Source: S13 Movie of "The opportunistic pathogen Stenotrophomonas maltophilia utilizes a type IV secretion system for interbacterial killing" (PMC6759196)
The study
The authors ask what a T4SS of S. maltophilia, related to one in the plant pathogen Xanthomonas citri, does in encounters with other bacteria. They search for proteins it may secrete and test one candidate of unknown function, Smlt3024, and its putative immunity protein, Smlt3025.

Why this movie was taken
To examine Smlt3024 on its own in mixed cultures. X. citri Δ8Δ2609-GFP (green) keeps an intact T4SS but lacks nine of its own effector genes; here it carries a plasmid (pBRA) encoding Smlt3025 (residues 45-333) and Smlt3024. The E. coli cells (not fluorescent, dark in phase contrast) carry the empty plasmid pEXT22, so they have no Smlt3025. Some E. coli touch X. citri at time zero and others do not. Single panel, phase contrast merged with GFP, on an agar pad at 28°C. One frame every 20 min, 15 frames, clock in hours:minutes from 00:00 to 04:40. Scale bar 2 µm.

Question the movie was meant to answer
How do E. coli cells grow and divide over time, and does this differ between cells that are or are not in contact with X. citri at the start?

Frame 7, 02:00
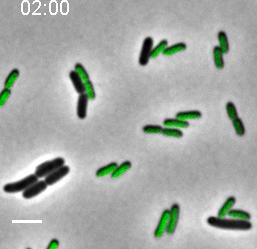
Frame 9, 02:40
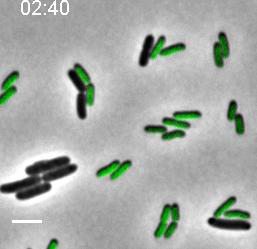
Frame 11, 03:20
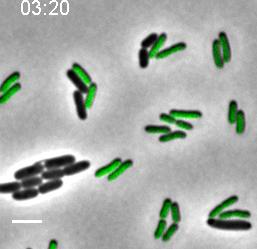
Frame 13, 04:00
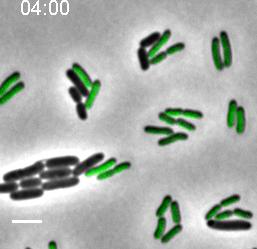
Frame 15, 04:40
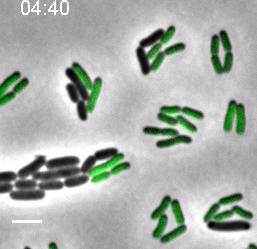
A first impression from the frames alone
Touched E. coli divide at abnormally small size after a long delay, adding little length per cycle. The frames show the flank-touched cell septating at only about 2.1 µm, about 200 min after the start, and the pair's daughter dividing at a similar size about 200 min after its birth. Free cells reached about 3 µm before early divisions and cycled in 60-100 min. It is established that E. coli in poor medium or with limited biosynthesis grows slowly and divides small, whereas blocking septation gives filaments. I infer that these cells may resemble a starved or biosynthesis-limited state in which division continues on a small growth increment, rather than cells with a division block. It is not a simple fixed-length rule. Two divisions at similar delays may be coincidence.

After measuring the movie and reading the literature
Toxin-hit bacteria divide late and slightly short
Two of four E. coli cells at sites touched by toxin-delivering neighbours divided after about three hours at roughly two micrometres, only one of them clearly shorter than protected cells of similar starting size, and the paper already reports that this toxin makes E. coli slow-growing and small.

When E. coli is touched by X. citri carrying Smlt3024, does it only slow down, or does it also divide after adding unusually little length? The test that would settle it, division length in many non-immune touched cells over full cycles, cannot be run: one movie shows delivery, with four touched-site cells, and only two divided late.

Both late divisions are real. The flank-touched cell went from 1.58 to about 2.1 um and showed a septum at 180 min, with daughters summing to 2.45 um. The pair's lower cell stayed near 1.55 um for 100 min, then split at 1.9-2.15 um about 180 min after separating from its sister. X. citri lay against it only from about frame 8; earlier its sister was the touched one. The other two cells did not divide: the sister at about 2.4 um, and a third at 2.7-2.9 um that stopped growing.

The size claim is weaker than it looked. The free reference cell was already 2.9 um and constricting at time zero. Four immune founders in S14, starting at 1.5-1.9 um and touching X. citri, divided at 2.25-2.88 um after 40-80 min. The flank cell overlaps all four; the lower pair cell is below all four. In fairness to the first reader, the last undivided length is lowest in the two S13 cells, and untouched newborns in this field mostly reached 2.4-2.9 um, although one stalled near 2.1 um. The firm difference is time: about 300 min for area to double, against about 92 min untouched.

That Smlt3024 makes cells slow and small yet still able to divide is the authors' own result. With periplasmic expression they give 2.1 versus 3.6 um and division for up to 8 h. I see slow growth in S12 and not in S10, S11 or S14. For delivery they plot 173 versus 77 min and show this field. Division length after delivery is all they leave out, and here it rests on two cells.

The likeliest account is slowed growth with septation still possible. Starvation, envelope stress and other causes are untested. Slow cells in poor media are small, chloramphenicol leaves size about constant, and Rcs activation slows growth and lowers added length; nothing here separates these. The authors' roughly 100 tracked cells per condition, matched for starting length against immune targets, could.

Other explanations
1) Founder size alone (short cells divide short). For: immune touched founders of 1.5-1.9 um divided at 2.25-2.88 um, overlapping the flank cell (4 of 4). Against: the pair's lower cell (1.9-2.15) is below all four, and founder size does not explain the delay. As a main contributor to the short length: about 0.5.
2) Frame-interval bias: fast cells grow about 15-20% between frames, which inflates the upper end of their bracket. Real; it does not affect the last-undivided lengths, which are still lower in the two S13 cells. About 0.3 as a contributor.
3) Envelope-stress (Rcs-type) response lowering added length. For: Rcs activation slows growth and lowers added length (PMC12607864) and Smlt3024 acts in the periplasm. Against: no reporter. About 0.1.
4) Translation limitation. Against: chloramphenicol leaves E. coli size about constant (PMC4631207). About 0.05.
5) Lag, crowding or nutrient depletion beside X. citri. For: late untouched cells also shorten and one stalls. Against: immune cells touching X. citri grow fast. About 0.05.
Contributors 1 and 2 can coexist with the best explanation, so the figures do not sum to one.

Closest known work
PMC6759196 (source, opened) is the nearest: same toxin and target, slow growth and small dividing cells under periplasmic expression, slow division on delivery. Left as new: only that one or two delivered-toxin cells divide at about 1.9-2.45 um, a detail not plotted.
PMC12607864 (opened, passages): Rcs activation slows growth and lowers length added per cycle; no toxin or contact.
PMC11137094 (opened, passages): slow-growing E. coli in poor media are smaller and sizer-like; nutrient cause.
PMC4631207 (opened, passages): nutrient limitation shrinks E. coli, chloramphenicol leaves size about constant, useless protein enlarges it.
PMC3723540 (search abstract only, not opened): slow-growing E. coli are smaller.
PMC8262851 (opened): no match for '3024', 'slow' or 'cell size'.

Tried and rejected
Automated tracking splits and merges crowded cells; only its summed areas and coarse late S12 lengths are used, and the S12 division range is therefore approximate. A check also lists early S12 divisions at 3-4 um, before the effect sets in or from merged neighbours. In a check, two S14 founders (about 1.5-1.7 um, lower right) merged with neighbours and were not scored; the 1.68 um founder was over-split at frame 2 but intact at frame 3. Its larger neighbour (2.24 um start, daughters 3.33 um) was not size-matched. Clipped line profiles in a check (crowded untouched cells; third cell at frame 15) were discarded; some clipped untouched values read only 2.1-2.3 um, which would narrow the difference from touched cells. Width: no consistent difference. S10-S12 were at 37C on LB and S13-S14 at 28C in AB medium, so lengths are not compared between the two sets. Searches for a later Smlt3024 mechanism or a target-shrinking delivered toxin gave no direct hit.

